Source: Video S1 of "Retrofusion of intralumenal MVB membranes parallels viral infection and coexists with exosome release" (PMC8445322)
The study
The authors built a chemically switchable reporter in living MelJuSo human melanoma cells to ask whether membrane of vesicles inside multivesicular bodies (MVBs, late endosomal compartments) can return to the MVB's outer, limiting membrane.

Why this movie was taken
It is the basic dimerizer-treated recording of the reporter line; a separate movie shows cells without dimerizer. Cells stably express the MVB membrane protein CD63 fused, through a TEV protease cleavage site, to GFP carrying a nuclear localization signal. They also express TEV protease as two inactive halves, which the dimerizer (a rapamycin analog) joins into active enzyme. Only GFP facing the cytosol can be cut. Single panel, confocal GFP fluorescence in white; before treatment the reporter is on MVBs and at the cell surface. Dimerizer is added at t = 0. The methods give one frame per 180 s for at least 6 h with a 63x objective; no clock or scale bar is visible in the frames supplied.

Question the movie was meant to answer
Does the amount or location of GFP signal in the cells change over time after dimerizer addition, and if so where and how fast?

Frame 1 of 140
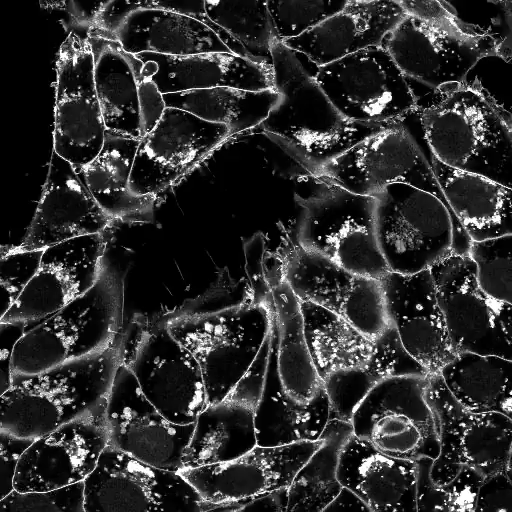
These melanoma cells are still carrying their CD63 reporter mostly uncut. CD63 is a tetraspanin that cycles between the plasma membrane and MVBs, and its GFP-NLS tag faces the cytosol at both the cell surface and the MVB limiting membrane. When limiting membrane buds inward to form intraluminal vesicles, the tag goes with it and ends up sealed inside the vesicle, out of reach of any cytosolic protease.

The dimerizer should assemble active TEV protease, which cuts the exposed tags and lets the nucleus import the freed GFP. Tags in intraluminal vesicles should stay protected unless those vesicles fuse back with the limiting membrane. An early nuclear rise could therefore come from the already exposed pool; continued loss from MVBs would be the more informative signal, although new reporter synthesis and CD63 traffic also matter.

Now, CD63-GFP outlines cell borders and fills bright MVB clusters beside the nuclei, with some scattered toward the periphery. A few larger compartments appear as rings, but most are too small to separate limiting membrane from contents. Nuclei are dim yet slightly above the cytosol, probably from a little background or very early cleavage. Expression varies between cells, so each is best compared with itself.

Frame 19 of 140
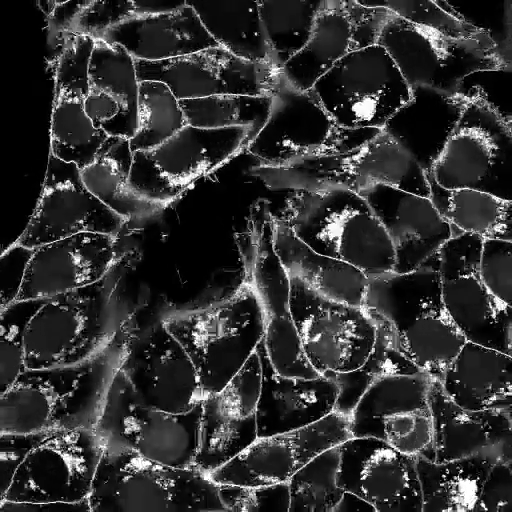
Over roughly the first hour (about 54 minutes at the stated frame rate), cleavage appears to have begun, but slowly and unevenly. Several nuclei have become modestly brighter and now stand out as smooth discs against darker cytoplasm, for example in the small cell at the right edge of the cluster and one below the open gap, while others have barely changed. That pattern fits NLS-GFP being cut from CD63 and imported. Import itself usually takes minutes, so protease assembly or cutting is probably limiting, with cell-to-cell differences in TEV-half expression a likely cause of the spread.

CD63-GFP still lines the cell borders and fills the juxtanuclear MVB clusters, so much of the reporter remains uncut. Because the exposed surface pool is not exhausted, this early nuclear gain cannot yet be credited to back-fusion. Scattered puncta look sparser, but image compression erases fine detail here, so I would not call that MVB loss. The cells also keep migrating, and the gap between them narrows.

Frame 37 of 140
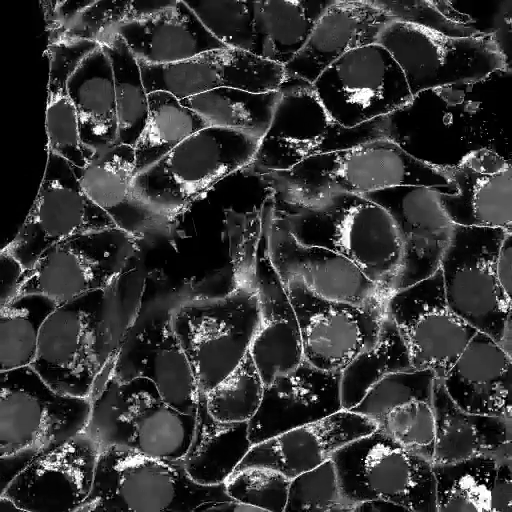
Cleavage is now spreading through most of the population. By about 1 h 48 min, NLS-GFP has built up steadily in many nuclei, including those that had barely changed at 54 minutes. The cytosol stays dark between the organelles, so import probably keeps pace with cutting, and the slow step remains protease assembly or access to the tag.

The cell with a large, compact MVB cluster beside its nucleus has gained little nuclear GFP, while neighbours with sparser MVBs have gained clearly. Substrate abundance alone therefore does not set the rate; low expression of one TEV half is a plausible reason.

CD63-GFP still marks cell borders and MVBs. The remaining surface reporter could be uncut, newly synthesised or recycled, so the nuclear rise still cannot be assigned to back-fusion.

At the upper right, one cell loses its hold within a single 3 min step at about 1 h 9 min, leaving CD63-positive specks where it had been attached, and rounds up over the next half hour against a neighbour with a bright nucleus. It keeps a continuous CD63-lined outline, so loss of adhesion is seen but death is not. Small CD63-lined bodies then appear in the gap it vacated, of unknown origin. Its spread-out MVBs draw together or leave focus as it rounds, so their loss should not count as cleavage.

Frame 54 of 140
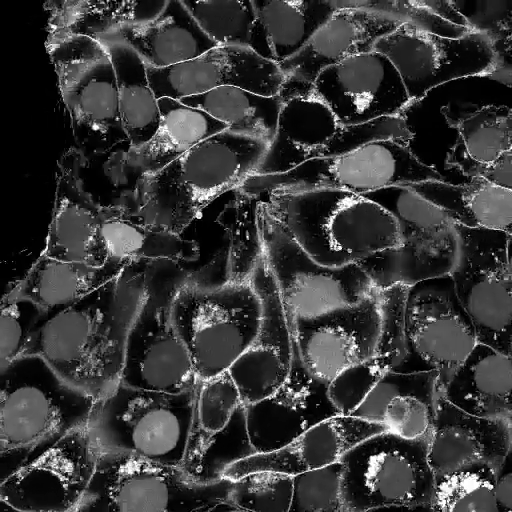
By about 2 h 39 min, TEV is still freeing GFP-NLS from CD63: nuclei that were already gaining GFP are brighter, and many slower cells have caught up somewhat, with cytosol still dark between organelles. A few cells barely respond, including the one whose MVBs hug its nucleus. That cell keeps abundant CD63-GFP, so a lack of active protease still fits best.

Some juxtanuclear MVB clusters now look smaller or dimmer while their nuclei gain GFP. This could be the first sign of MVB depletion, but focus and organelle movement could also explain it, and reporter remains at cell borders.

Along the left margin, cells rearrange abruptly over the last few minutes, leaving ragged membrane. A bright nucleus shifts and shrinks, so part of its extra brightness is probably compaction rather than cleavage.

At the upper right, the rounded cell widens again beside its bright neighbour, showing a dim nucleus and MVBs, so it survived its retraction. A second rounded body assembles in the vacated gap, touches it, and from about 2 h 20 min spreads as a cell with its own nucleus, probably one that had been rounded above the focal plane.

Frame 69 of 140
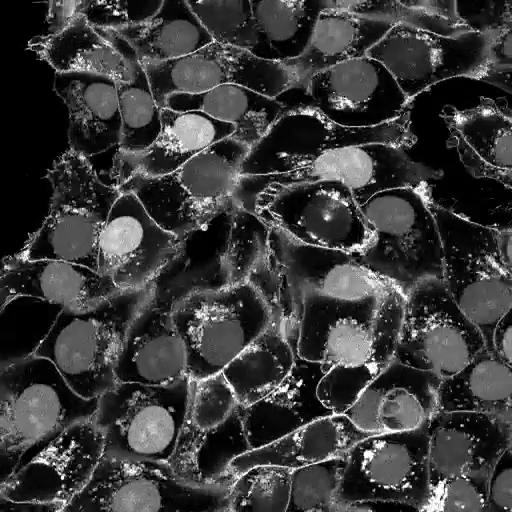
TEV keeps releasing GFP-NLS at an undiminished pace by about 3 h 24 min. Most intermediate nuclei brighten by roughly a quarter or more over these 45 min, the same absolute rate as in the previous interval, and the brightest also climb; only a few stay dark. The cuttable pool is therefore not visibly running down. Surface reporter persists, and continued synthesis, recycling or back-fusion could each keep supplying exposed tags.

At the left margin, the disturbed cell respreads and its nucleus becomes round and larger again while staying very bright. That weakens my compaction explanation and favours real GFP import.

The poor responder whose MVBs hugged its nucleus contracts abruptly early in the interval, leaving retraction fibres and folded membrane. Its MVB arc breaks up and some organelles come to lie over the nucleus, where the bright spot is probably MVBs above or below it, not imported GFP. Because this cluster disperses with almost no nuclear gain, looser or smaller clusters elsewhere cannot by themselves be read as MVB cleavage.

On the right, a bright-nucleus cell withdraws from its neighbours, trailing thin fibres and opening a gap.

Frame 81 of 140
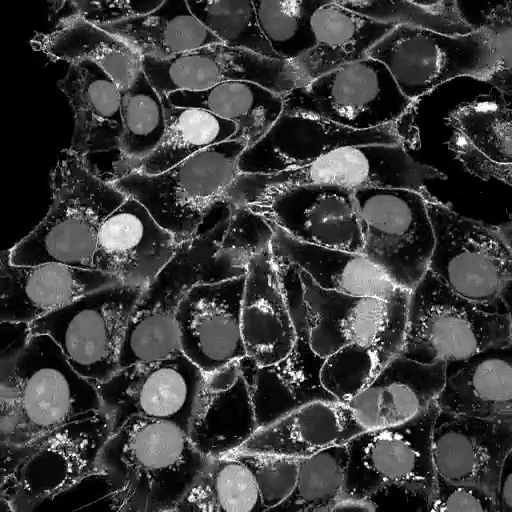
By 4 h, TEV is still freeing GFP-NLS: the strong responders, including the respread left-margin cell, now have the brightest nuclei in the field, and most intermediate nuclei have gained about another 15% in 36 min, holding the earlier pace. Unbroken gain argues against exhaustion of cuttable reporter. CD63-GFP persists at cell borders, so continued supply from synthesis, recycling or back-fusion all remain possible.

In the bright upper-left cell, the MVB cluster has dimmed while its nucleus gained GFP. In contrast, a lower-left cell with an almost dark nucleus keeps abundant MVB reporter. This fits cleavage-linked MVB loss, though focus could contribute.

The contracted poor responder stays dim; the spot over its nucleus stretches into a short bar, which fits MVBs in a nuclear fold or above it better than imported GFP. A central dim-nucleus cell elongates between neighbours, and its MVBs gather at opposite sides of the nucleus, redistribution without much apparent cleavage. The bright nucleus at the lower edge moved into view, so it is not new import.

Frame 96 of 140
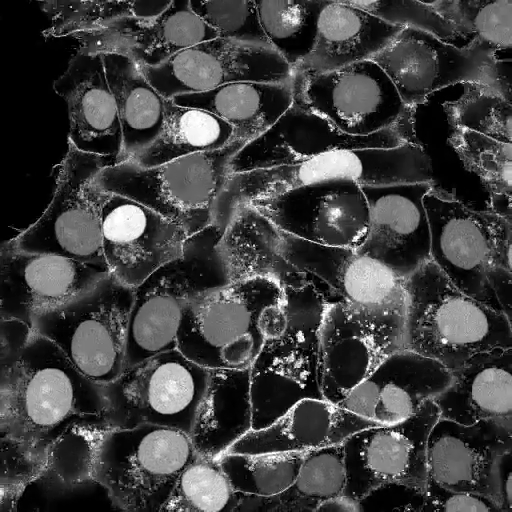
By 4 h 45 min, TEV is freeing GFP-NLS as fast as at any time so far: most intermediate nuclei gain roughly 15–20% in 45 min. The upper-left, left-margin and upper-central nuclei are brighter again, now close to display white, so their further rise will soon be hidden. Cells with almost dark nuclei, including two in the centre, still hold large MVB clusters, which strengthens the link between cutting and MVB loss. The lower-right cell with MVBs around its nucleus loses much of that signal with modest nuclear gain, so focus could contribute there.

The central elongated cell pulls in steadily to a small, CD63-lined round profile packed with puncta. It may be detaching, dying or being overgrown. Beside it, a moderately bright nucleus shrinks from view over about half an hour without its cytosol brightening, so it more likely left the focal plane than leaked GFP.

The poor responder loses its retraction fibres, but its nucleus stays dark around the persistent MVB spot. CD63-GFP at cell borders still leaves the GFP's source unresolved.

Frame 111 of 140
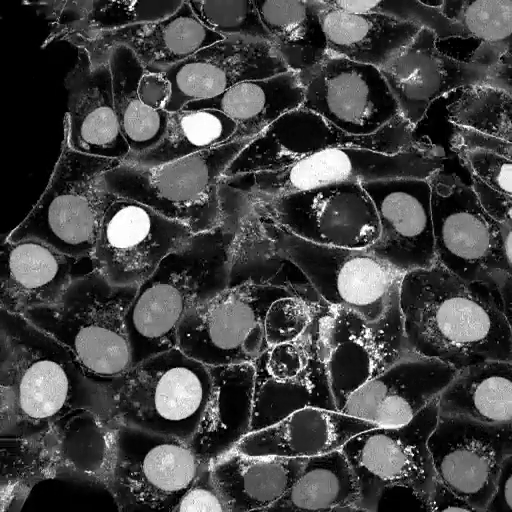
By 5 h 30 min, GFP-NLS is still accumulating in nuclei at the same pace: most intermediate nuclei gain about another 15% in 45 min, while the strongest responders are reaching display white, where further gain is hidden. Cells with almost dark nuclei still hold dense CD63-positive MVBs, so a lack of active TEV remains the best explanation for them.

In the poor responder, MVBs slide off the nucleus within about 20 minutes and gather beside it, exposing a still dim nucleus. This confirms that the spot was organelles. The lower-right cell regains a small cluster beside its nucleus, but less than it had at 4 h, and its nucleus has brightened by about a quarter. Focus or redistribution explains part of its MVB change; cleavage probably accounts for the rest.

The small central round profile enlarges and lengthens. A second CD63-lined round then appears within about 6 min inside the MVB cluster of the dark-nucleus cell below, while the first keeps its size and never pinches. That is not what division would look like; rounded cells entering the focal plane, or pushing over or into their neighbour, fit better. Another rounded profile with diffuse GFP emerges at the upper left, its fate unclear.

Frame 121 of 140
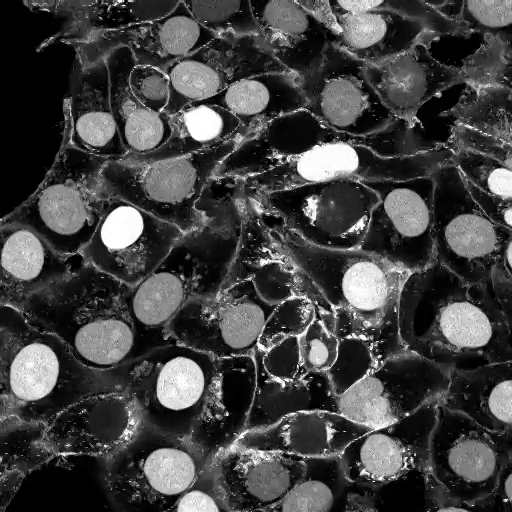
By about 6 h, nuclear GFP-NLS is still climbing: intermediate nuclei gain roughly 10% in half an hour, close to the earlier absolute pace, and the strongest are at display white, so further gain there would be hidden. Cuttable CD63 is therefore still being exposed or supplied six hours after dimerizer. Cells with dark nuclei still carry dense MVBs, including the lower-left cell, whose MVBs gather along one side of its nucleus, and the poor responder, whose MVBs flank its nucleus.

The two central round cells flatten against each other into angular, CD63-lined profiles with dark interiors, so they are probably poor responders packed together in this plane. Between them and the dark-nucleus cell to the right, a small cell with a moderately bright nucleus emerges over about 20 minutes. It is probably rising into focus, and may be the nucleus that vanished earlier, since import in its neighbours is far slower.

The rounded upper-left cell widens and its diffuse GFP resolves into a discrete dim nucleus. It could be respreading with nuclear re-import after mitosis, or simply coming into focus.

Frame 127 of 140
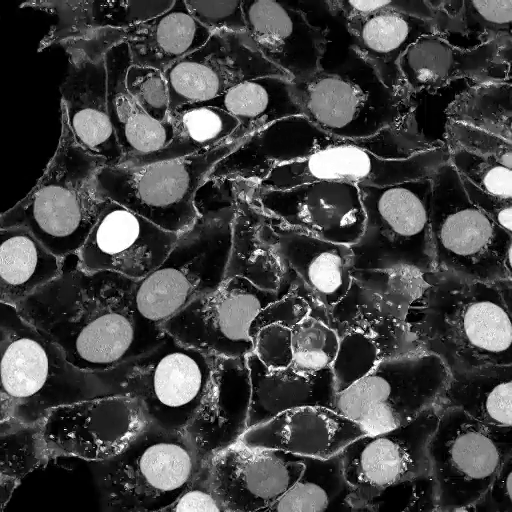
By about 6 h 18 min, nuclear GFP-NLS has edged up again, by about 4% in these 18 min, a small step that continues the same slow rise; dark-nucleus cells are still rich in CD63-positive MVBs.

The main change is mechanical. A bright-nucleus cell right of centre holds its shape, then within one 3 min step, by about 6 h 15 min, its body snaps toward its left side, leaving flat membrane and taut retraction fibres. This is probably actomyosin recoil after an adhesion failed. Its nucleus loses about 40% of its area in the plane but brightens only slightly. Near display white real concentration could be masked, yet a nucleus that grows taller as the cell rounds is at least as likely as compaction. The GFP stays nuclear, so the envelope seems intact. At the upper right, a dim-nucleus cell retracts similarly about 6 min earlier, its scattered MVBs drawing into one juxtanuclear cluster with little nuclear gain.

In the small central cell, the nucleus becomes a crescent against the lower edge, beside a round, diffusely GFP-positive body. A large vacuole or internalised cell could press on it, but overlap in depth could look alike.

Thin bright streaks reappear over the poor responder's nucleus, probably MVBs again. The upper-left rounded cell's nucleus stays small and dim, giving no support for post-mitotic re-import.

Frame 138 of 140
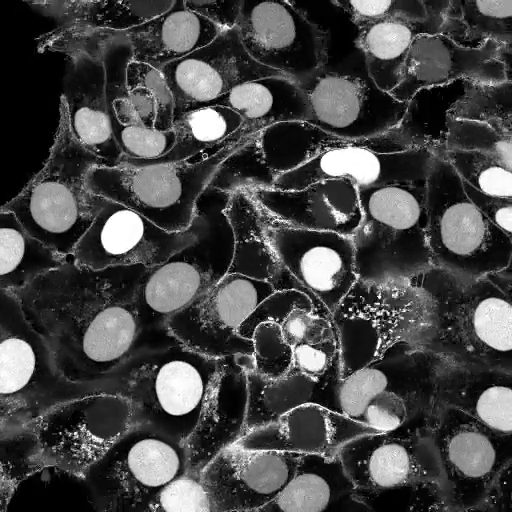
By about 6 h 51 min, GFP-NLS import is still adding to most nuclei: intermediate ones gain roughly 5–10% in the half hour, and the strongest remain at display white, where gain cannot be seen. Dark-nucleus cells keep dense CD63-positive MVBs; one right of centre spreads many puncta beside its nucleus, and the lower-left cell gathers its own below the nucleus. Both relocate reporter without visible cleavage.

The recoiled bright-nucleus cell recovers in part. Its nucleus is rounder and larger within about 6 min, then gains a persistent notch, and its area in the plane stays about a quarter below that before recoil. CD63 outlines an intact cell and the GFP stayed nuclear, so the cell survived the recoil without returning to its former spread shape.

In the small central cell, a compact bright GFP body condenses within the round profile above the nucleus. A second crescent nucleus, at lower right, becomes capped by another round, dim body. Internalised cells or large vacuoles are now likelier than chance overlap, though depth is unresolved. At the upper left, a second dim nucleus appears among nested CD63-lined profiles, perhaps another cell-in-cell arrangement or daughters.

The poor responder's MVB streaks join into a bar between two nuclear lobes, supporting a fold.

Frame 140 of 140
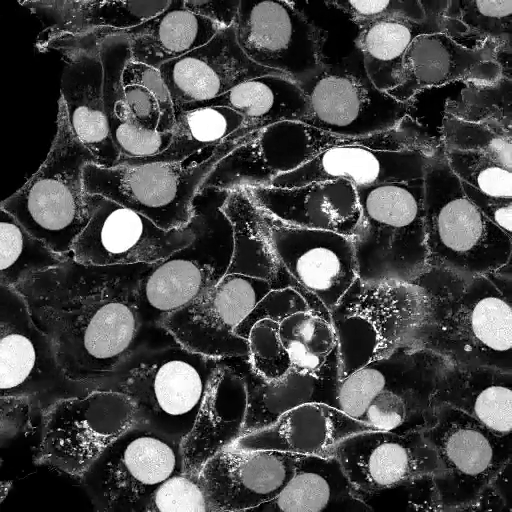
By about 6 h 57 min, 6 min after the last look, nuclear GFP-NLS has not visibly changed, which is expected because the steady rise adds only about 1% in so short a time. Dark-nucleus cells keep dense CD63-positive MVBs.

In the small central cell, the CD63-lined round profile enlarges within minutes and the bright nucleus beneath goes from rounded to flat-topped to indented and lobed. This coupled deformation favours a real internal body, an engulfed cell or swelling vacuole, pressing on the nucleus. Its GFP stays confined, so the envelope is probably intact.

In the poor responder, the MVB bar loosens into scattered puncta over a still dim nucleus, which weakens my fold explanation: the organelles may lie above the nucleus, or the fold is opening. The recoiled cell's nuclear notch partly fills out.

Overall, GFP kept moving into most nuclei at a nearly constant pace from the first hour to the end, unevenly between cells and without levelling off. Such steady release is compatible with back-fusion gradually exposing protected tags, because a fixed exposed pool should run down under efficient cutting. Recycled surface reporter, new synthesis and slow TEV assembly or cutting remain alternatives that this recording cannot separate.

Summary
CD63-GFP-NLS occupies the plasma membrane and MVBs, and tags carried into intraluminal vesicles are shielded from cytosolic TEV. Once the dimerizer joins the TEV halves, exposed tags are cut and the freed GFP-NLS is imported; shielded tags should become cuttable only if their vesicles fuse back with the limiting membrane. At the start, nuclei were dim while MVBs and cell borders were bright. Some nuclei had gained GFP by 54 min, and most had by 1 h 48 min to 2 h 39 min. The cytosol stayed dark, so import probably kept pace with cutting. From then on, most nuclei brightened at a nearly constant rate to the end at 6 h 57 min, with no plateau; only the few strongest reached display white. Over the movie, punctate MVB signal across the field roughly halved, while a minority of cells kept dark or dim nuclei and bright MVBs. Meanwhile, cells migrated, closed the central gap and sometimes retracted and respread.

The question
The movie clearly shows that GFP changes location: it shifts from MVBs to nuclei over hours, with at most modest loss from cell borders, whose contrast falls by about a fifth. Frames 1, 54, 96 and 140 show this best. Onset is visible by about 1 h, most nuclei gain by 2–3 h, and the gain continues at much the same pace through 7 h. In a companion recording of cells in which nuclei stay faint, MVB signal also holds steady over the same number of frames, so imaging alone does not explain either change. Total GFP cannot be judged, because focus and cell movement intervene and the brightest nuclei saturate. Whether back-fusion supplies the GFP is answered only partly. Steady release with MVB dimming in responders, but much less in dark-nucleus cells, fits gradual exposure of shielded tags. Yet surface reporter, synthesis, CD63 traffic, lysosomal turnover and slow TEV assembly or cutting could contribute.

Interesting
1. Neighbouring cells respond very differently, and dark-nucleus cells largely keep their MVB reporter. Low expression of a TEV half is probable; differing back-fusion is possible. I am confident of the pattern, not the cause. Staining both halves after imaging, and testing cleavage of a purely cytosolic TEV reporter, would separate these.

2. CD63-lined round bodies lie inside or against other cells, and some nuclei beside them become crescent-shaped late on. One nested profile at lower right is present in frame 1, so at least that one is not caused by dimerizer. In entosis, a form of cell-in-cell invasion, the outer cell's nucleus is typically crescent-shaped [PMC10907354], so cell-in-cell engulfment is moderately likely here; large vacuoles or overlap remain possible. Z-stacks with mixed-colour cells and a DNA dye would test it.

3. A cell recoils within 3 min at about 6 h 15 min. Its nucleus loses about 40% of its area in the plane, rounds out again within some 10 min but stays about a quarter smaller, and retains its GFP. Adhesion failure under actomyosin tension is likely, and an intact envelope probable. Myosin inhibition, adhesion markers and faster imaging would test this.

